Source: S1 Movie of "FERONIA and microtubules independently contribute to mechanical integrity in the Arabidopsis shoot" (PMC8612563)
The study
The authors ask how plant cells sense and resist mechanical stress in their walls. They test mutants of candidate wall sensors, including the receptor-like kinase FERONIA, and change the stress on cells with drugs, local ablation or the water availability of the growth medium.

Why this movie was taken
To challenge the walls of the feronia mutant fer-4 with a sudden osmotic change. Seedlings grew for 4 days on 2.5% agar (less available water), then were moved to 0.35% agar (more available water) and imaged in water. The field shows cotyledon pavement cells, the jigsaw-shaped epidermal cells. Single greyscale channel: propidium iodide (PI), which stains wall pectins and marks cell contours; the authors also use strong PI staining to score loss of cell integrity. Each frame is a confocal stack projected in 2D with SurfCut. 17 frames: t0 just after transfer, then 1 to 16 h, apparently hourly. Frames were aligned by software, so black borders are not biological. No printed clock or scale bar; only fer-4 is shown.

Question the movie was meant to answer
Do the shape, outline or PI staining of fer-4 epidermal cells change after the transfer, and if so when and in which cells?

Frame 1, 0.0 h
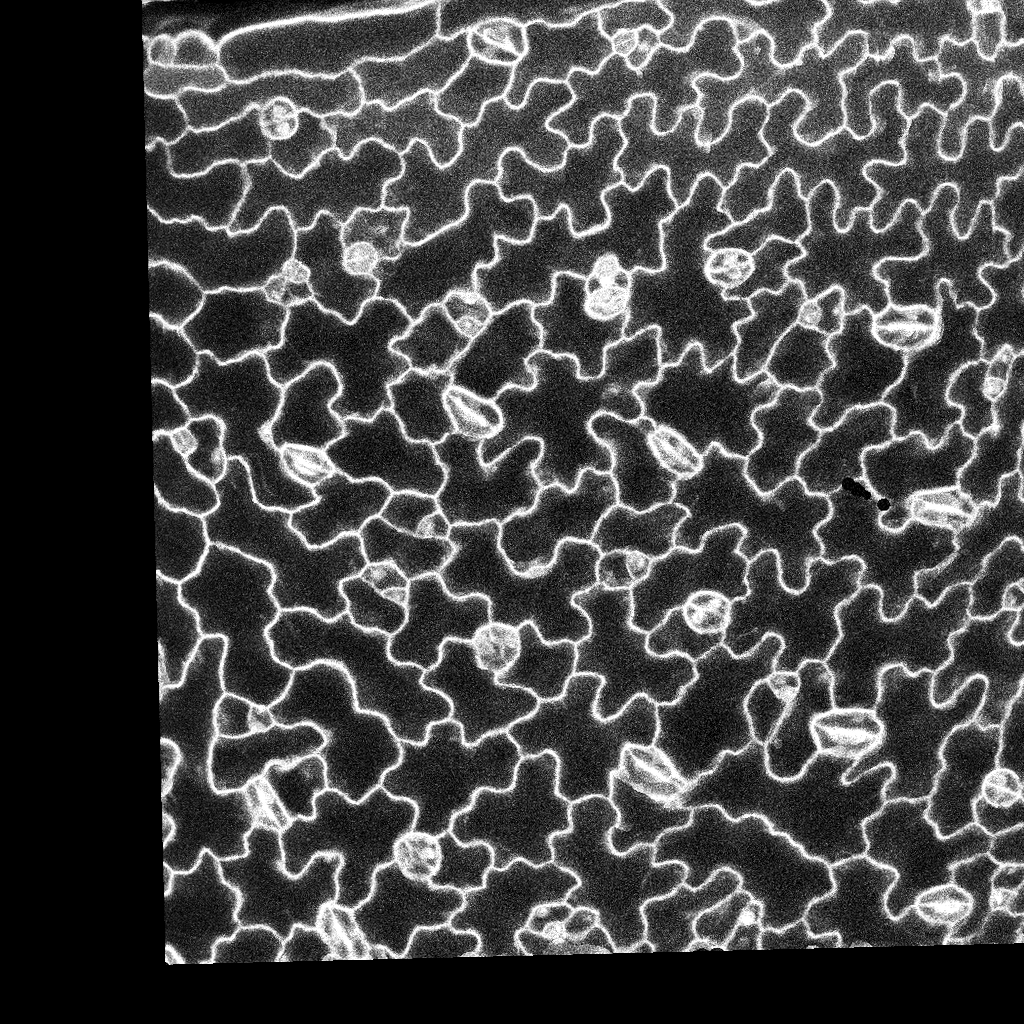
This is the cotyledon epidermis of a fer-4 seedling, a continuous sheet of lobed pavement cells glued together through their pectin-rich walls. Among them sit paired guard cells, some around a slit-like pore and others still rounded and probably young, with small stomatal-lineage cells nearby. A few long, smooth cells run along one side, probably at the cotyledon margin.

Each cell's vacuole draws in water and presses the protoplast against its wall. The wall carries that turgor as tension, and growth depends on the wall yielding without failing. In other work, FERONIA, a plasma-membrane receptor kinase with an extracellular domain that binds pectin, helps cells monitor and maintain the wall. Moving from 2.5% to 0.35% agar makes water easier to take up, so turgor and wall tension should rise, here in cells lacking normal FERONIA function.

Just after transfer, the pavement cells appear intact. PI traces continuous contours around dark interiors, as expected when living membranes exclude the dye, and I see no clearly burst or dye-filled pavement cell. The stronger signal in guard cells and small lineage cells follows cell type, so it probably reflects their walls and shape rather than damage. This is the baseline; turgor itself is not measured.

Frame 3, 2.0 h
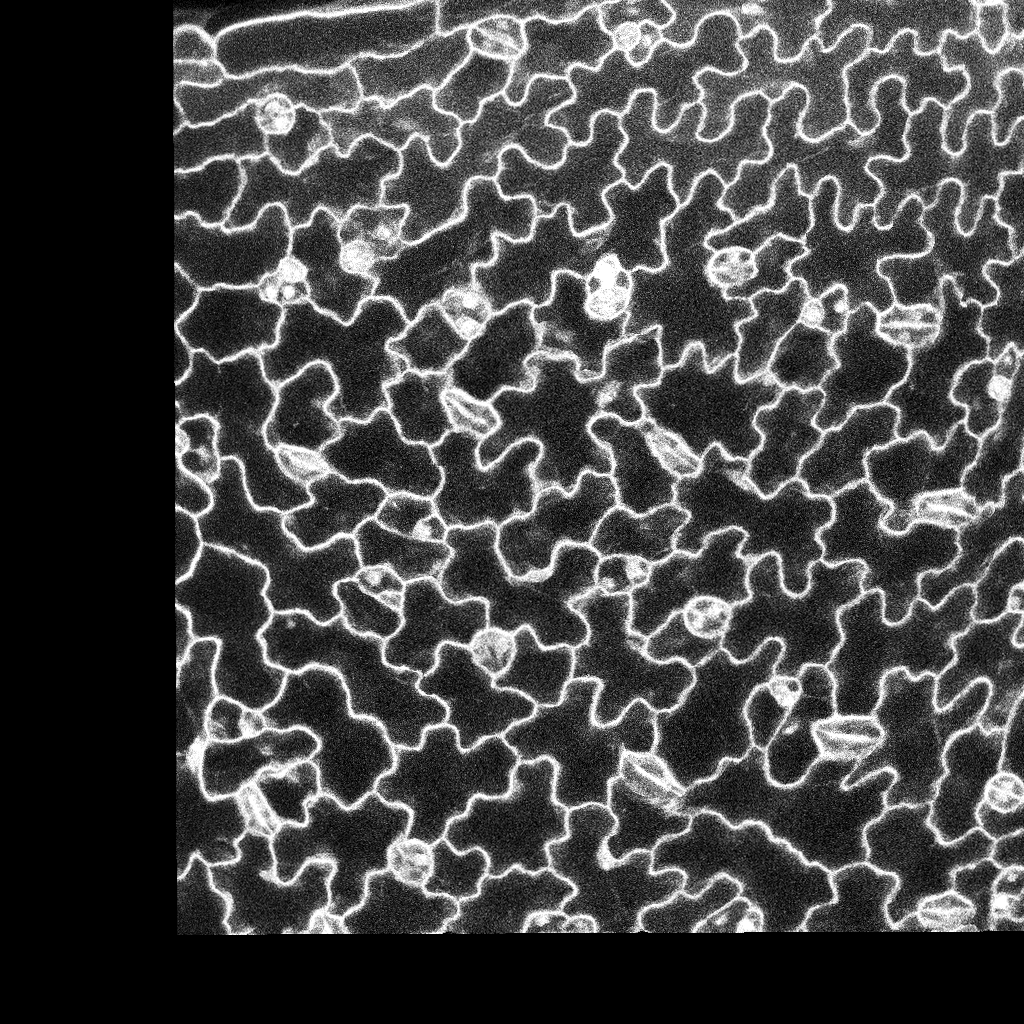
The small stomatal-lineage cells respond first. Over two hours several of them gain rounded PI-bright bodies, faint or absent at transfer, clearer in some cells by 1 h and distinct in more by 2 h. PI also binds nucleic acids, so these are probably nuclei reached by dye that crossed a leaky plasma membrane, an early sign of lost integrity. Slow dye loading, or young cells that are naturally more permeable, could give the same picture. My earlier attribution of their signal mainly to walls and shape now looks incomplete.

The pavement cells still exclude PI and keep their lobes and neighbours. Distances between stomata grow by roughly 1–2%, consistent with slight swelling or growth, though alignment could contribute. Hazy PI patches appear beside some pavement walls, and a few contours look locally kinked. These may be early wall disturbance, or tilted walls flattened by projection. No pavement cell has visibly burst, so if turgor has risen, their walls are still holding.

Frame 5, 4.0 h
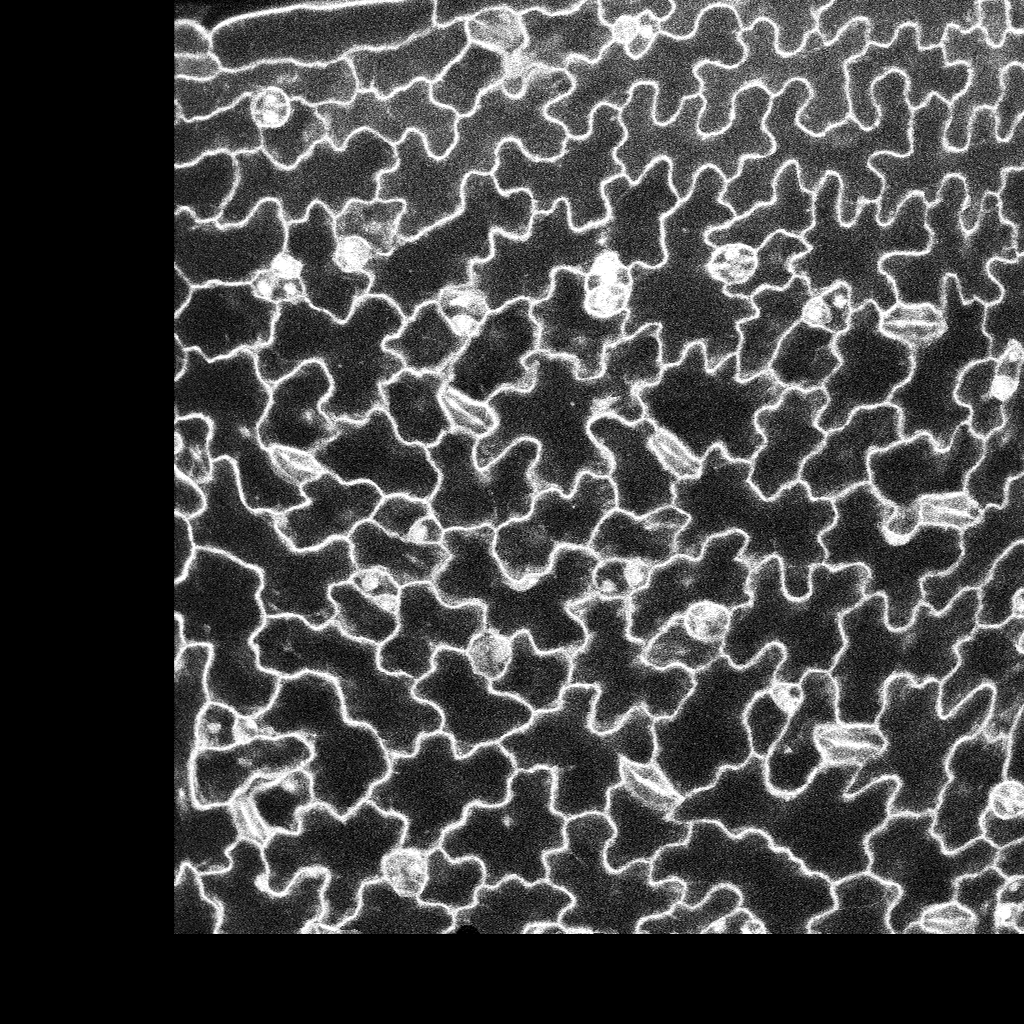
The epidermis keeps expanding while the pavement cells hold. Stomata move apart by about another 1–2% over these two hours, in more than one direction, so the sheet is probably stretching or growing as cells take up water, though alignment and flattening of a curved surface could contribute. Each pavement cell I can follow keeps its lobes and neighbours, and its interior stays largely dark.

PI entry remains concentrated in small cells. The bright bodies in the stomatal lineage persist. By 4 h, diffuse or rounded signal also appears beside a few stomata. One such patch, next to a stoma near the margin, brightens between 3 and 4 h, but the same place was bright at 1 h and had faded by 2–3 h. A cell that had lost its membrane barrier should not become dark again, so this patch is more likely a tilted wall caught by the projection than dye entry. Slow dye loading remains possible in the other small cells.

Several of the hazy patches noted beside pavement walls at 2 h have faded, which weakens my suggestion of early wall damage there. Some lineage cells may be leaky, but the tissue is not bursting.

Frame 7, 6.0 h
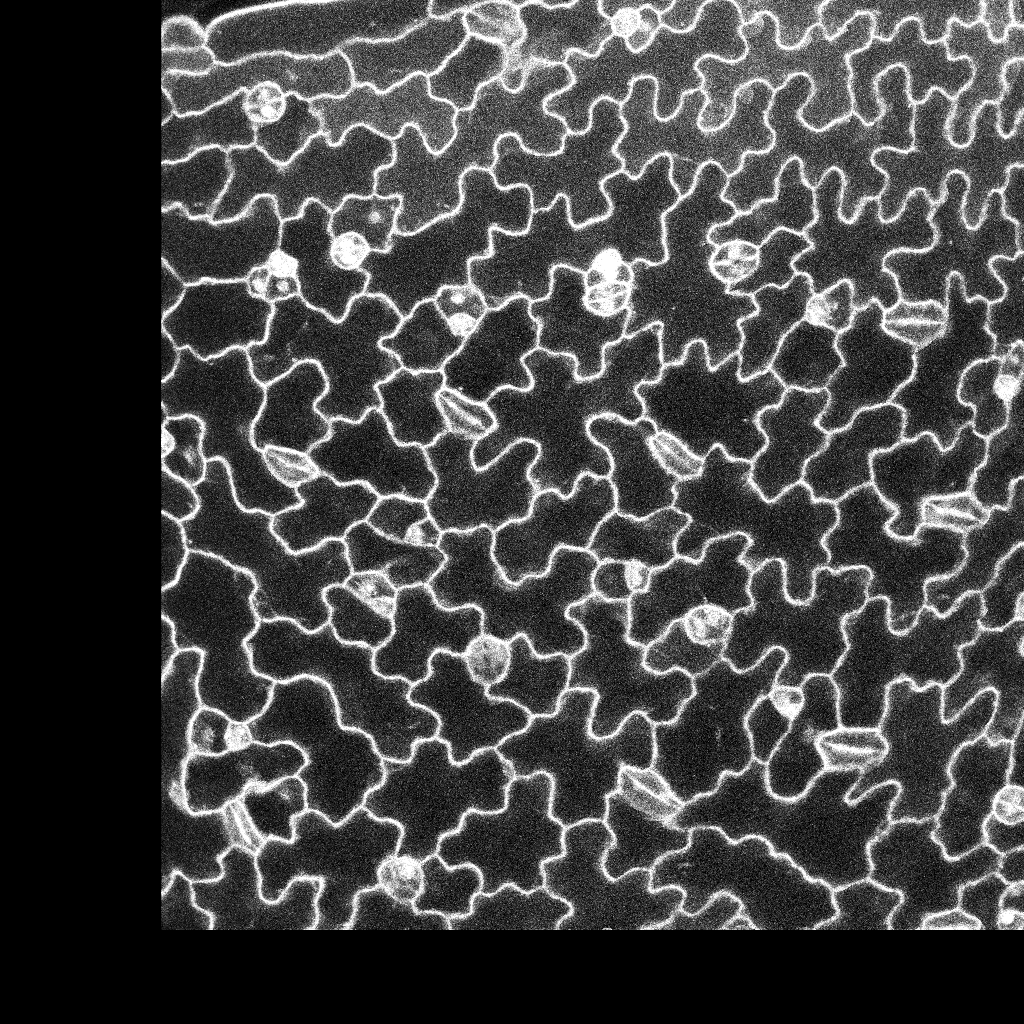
The fer-4 epidermis keeps enlarging without losing pavement-cell integrity. Widely separated stomata move another 1–2% apart both along and across the field. An increase this steady, hours after transfer, suggests that walls are yielding and growing under turgor as well as stretching elastically, though tissue flattening could add to it.

Pavement cells keep their lobes, neighbours and dark interiors. Most of the remaining hazy patches and kinks beside their walls are gone by 5 h, and most contours stay cleaner at 6 h. Tauter walls could contribute, but clearing across so much of the tissue fits a better surface projection at least as well. The patch beside the stoma near the margin shows this most clearly: it vanishes at 5 h and is back at 6 h, while the contours around it stay in place. Lost membrane integrity would not come and go like this.

The small cells do not show progressive failure. Haze fades in several cells beside stomata; one near the margin now shows a discrete rounded body instead. A few lineage cells stay strongly stained while the bodies in others dim, so PI loading there differs from cell to cell without visible collapse.

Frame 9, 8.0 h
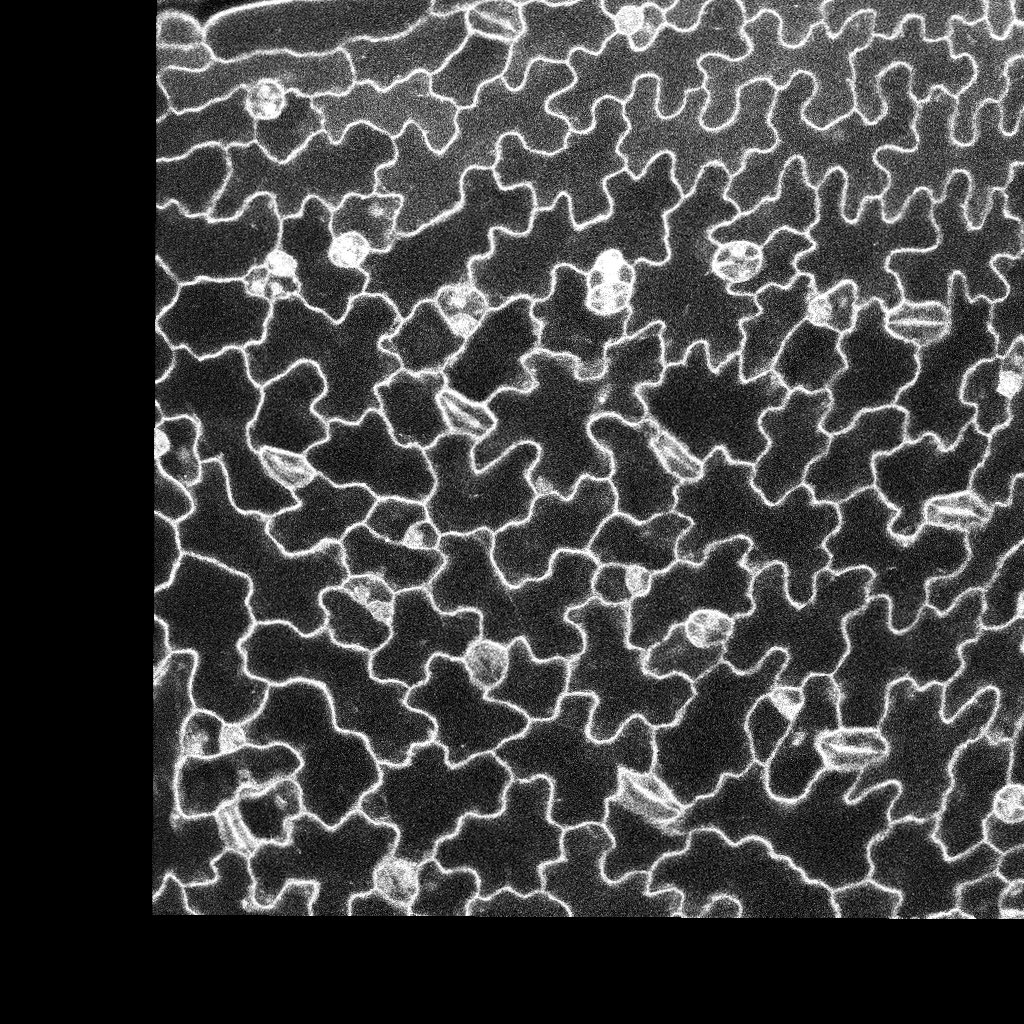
The fer-4 epidermis is still enlarging slowly and its pavement cells remain intact, so eight hours of easier water uptake have not overwhelmed their walls. The sheet lengthens by a little under 1% along each axis, about half as much as in the previous two hours. Growth may be slowing, though a change this small could also come from alignment or a slight tilt of the cotyledon.

Haze returns beside several pavement walls at 7–8 h, while the cells there keep their lobes and mostly dark interiors. Its coming and going supports uneven surface projection over lasting wall damage. One cell cut off by the field edge looks greyer inside at 8 h; it could be leaking, or its wall could be tilting into the projection.

In several young stomata, PI signal surrounds rounded dark compartments, much as it did in some of them at transfer, and a few of the discrete bodies seen earlier in lineage cells are less distinct. The compartments are probably vacuoles or plastids excluded by dye-containing cytoplasm, and shifts in the sampled depth could change how clearly they show. These cells keep their outlines, so PI entry here does not amount to collapse.

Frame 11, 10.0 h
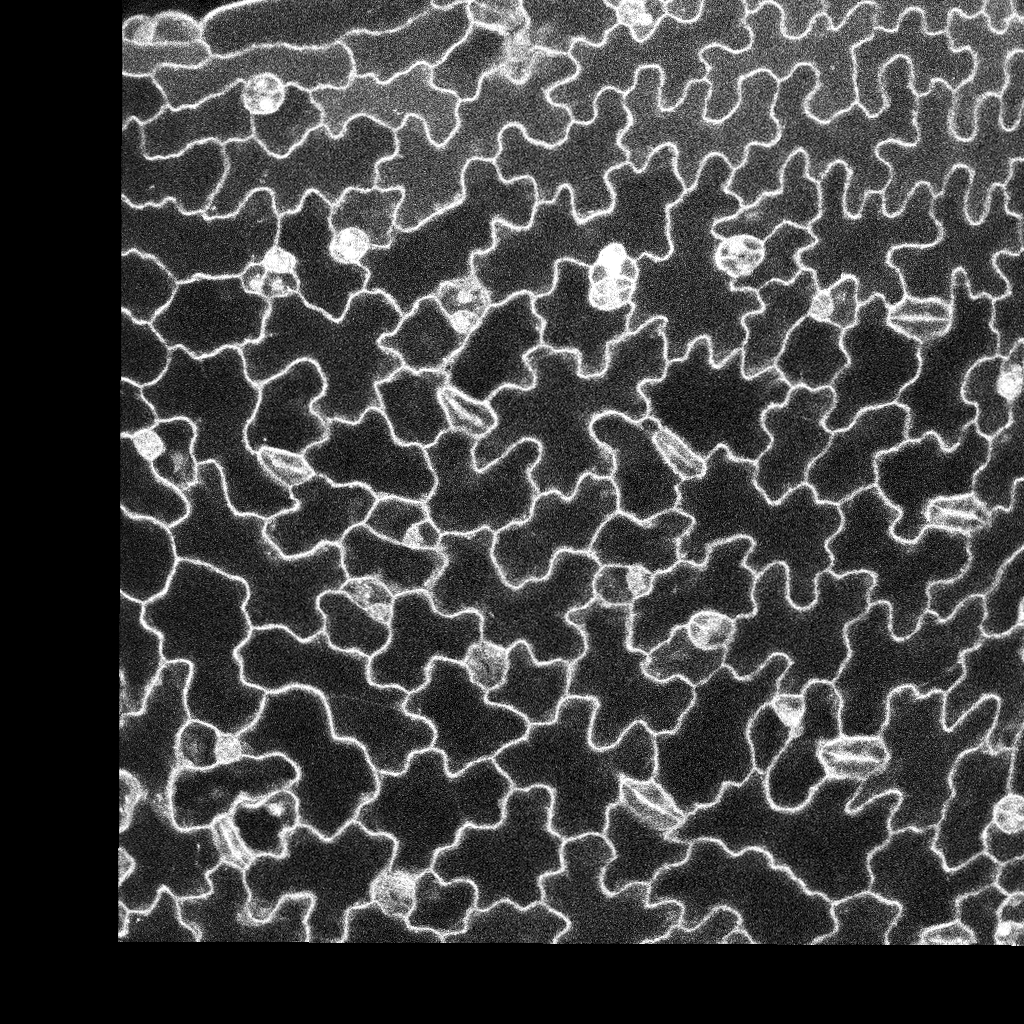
The fer-4 epidermis continues to enlarge, mainly along one axis: stomata move about 2–3% apart along it, with well under 1% across. The rebound after the small increase at 6–8 h makes my hint of slowing doubtful. The expansion across is also uneven, about 1.5% in one half of the field and none in the other. Walls are probably still yielding under turgor, but a curved cotyledon turning slightly under the objective would widen one side and foreshorten the other, so the apparent direction of growth is not secure.

The pavement cells keep their lobes, neighbours and mostly dark interiors. Haze beside several central walls clears again, and the edge cell that looked greyer at 8 h now resembles its neighbours, so lasting leakage there is unlikely.

Beside the stoma near the margin, diffuse signal returns at 9 h and strengthens by 10 h, obscuring the local contour. The same patch was bright at 1, 4 and 6 h and cleared each time. It is therefore probably a steep wall caught by the projection, not a cell losing integrity. Elsewhere, stomatal-lineage cells retain their outlines and internal signal without a wider wave of dye entry.

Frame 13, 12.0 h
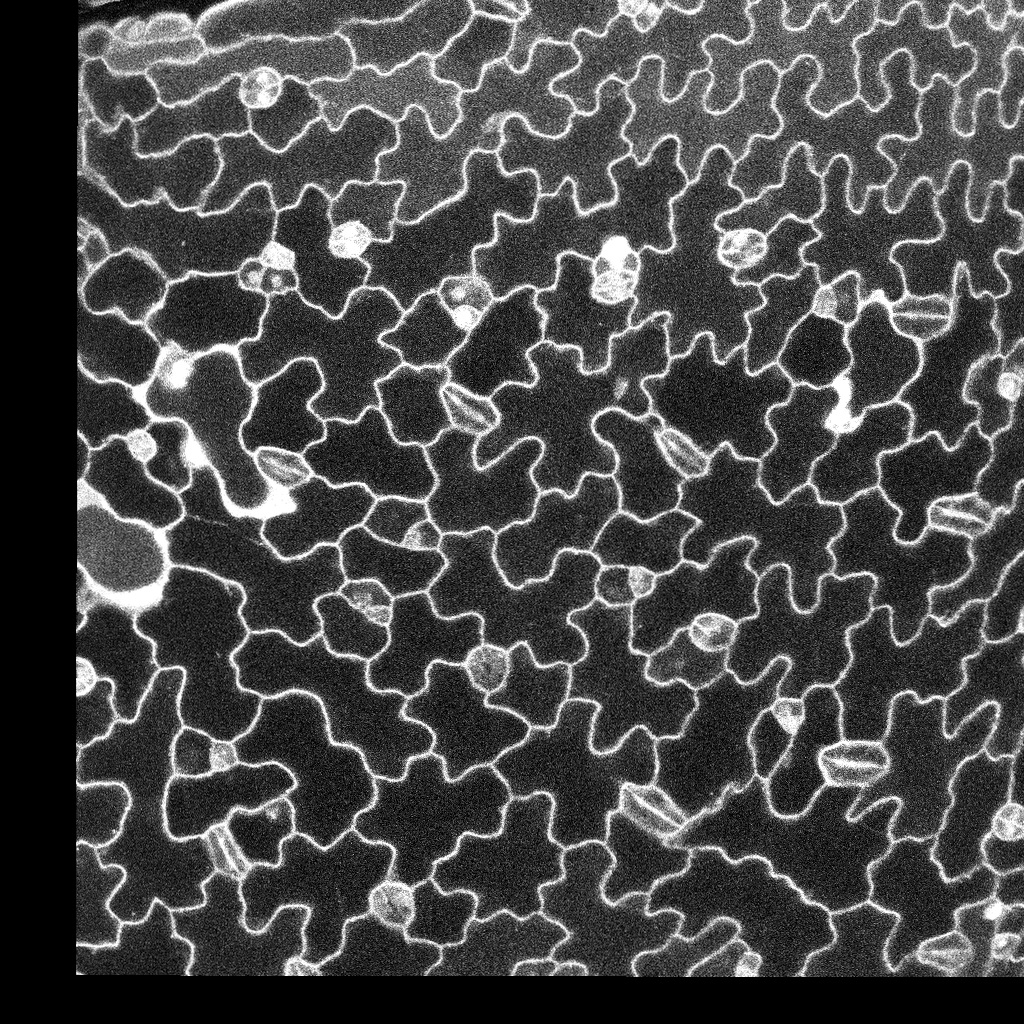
Individual pavement cells now lose integrity, abruptly and with a delay. By 11 h, one large cell beside a stoma has bright PI along its periphery and in its lobes, surrounding a smooth greyish compartment. A smaller pavement cell next to another stoma has bright signal packed into its corners. By 12 h, a third cell, near the first, shows the same pattern. PI has probably crossed a failed plasma membrane and bound cytoplasmic and nuclear nucleic acids, while the tonoplast still largely holds the dye out of a rounded vacuole. In the first cell, the signal becomes more compact and intense by 12 h, which favours progressive death over projection haze.

Most neighbours remain dark. The sheet lengthens by about 2% along one axis and under 1% across, so failure is cell by cell within an expanding tissue. Walls weakened without FERONIA could explain it, but no wall break is visible, and imaging stress remains possible.

The patch near the margin at 10 h has largely cleared, so it was probably projection.

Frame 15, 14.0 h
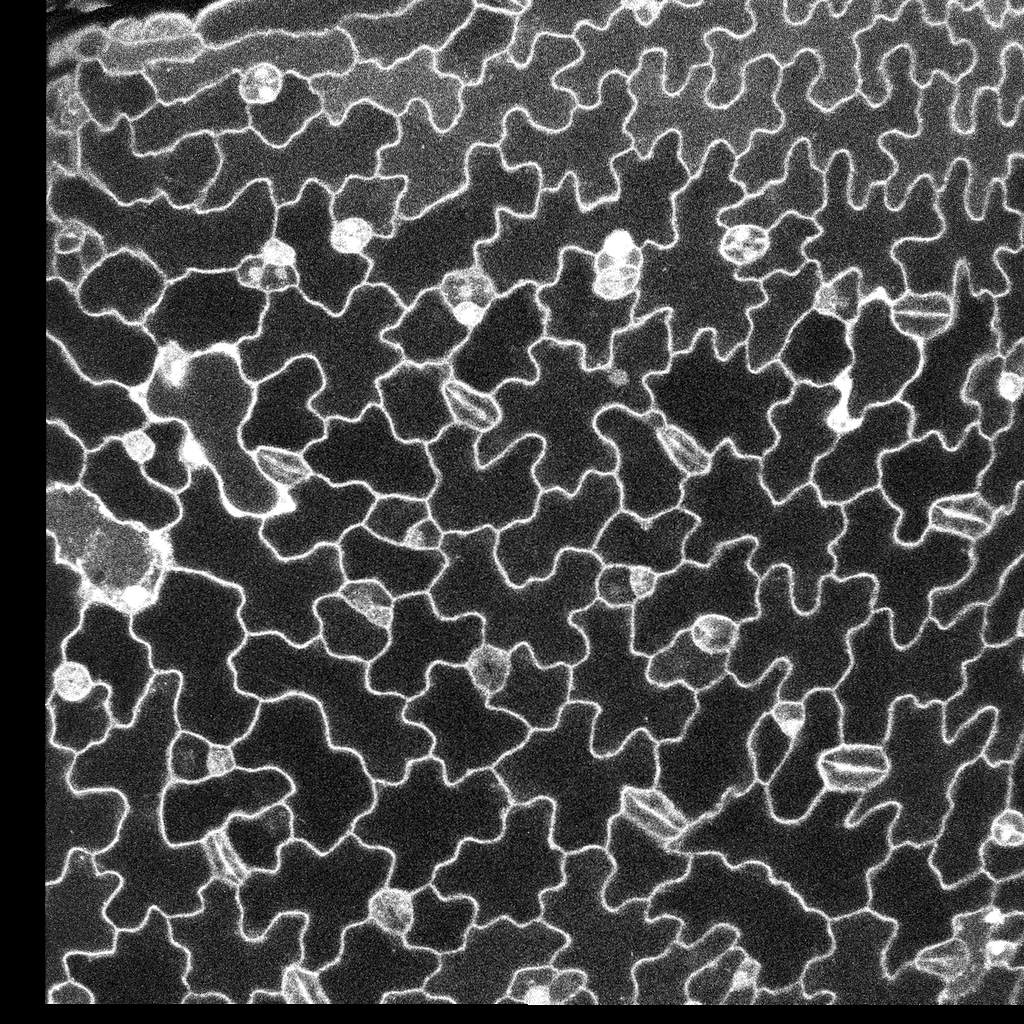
The last pavement cell to take up PI now loses its inner compartment too. At 12 h its bright, probably cytoplasmic rim enclosed a smooth, rounded compartment. By 13 h that boundary has broken up and the interior brightens; by 14 h the cell holds mottled signal, granular wall-side remnants and a compact bright body, probably the nucleus, while the interior has dimmed by about a third. The tonoplast has most likely ruptured, mixing vacuole sap with dead cytoplasm; in other plant cells this releases hydrolases that digest the contents. Digestion, settling or loss of stained material could explain the dimming.

The large cell beside the stoma failed earlier yet keeps its smooth compartment, which grows no greyer over these two hours, and the smaller cell still has signal packed in its corners. Plasma-membrane failure and vacuole collapse are therefore separate steps, with timing that differs between cells.

I see no new pavement cell fill. Adjacent neighbours exclude PI, so death is not spreading by contact. Stomata separate by about 1.5% along one axis and hardly at all across, so the sheet still expands, more slowly than before. No wall break is visible, so the cause of death remains unresolved.

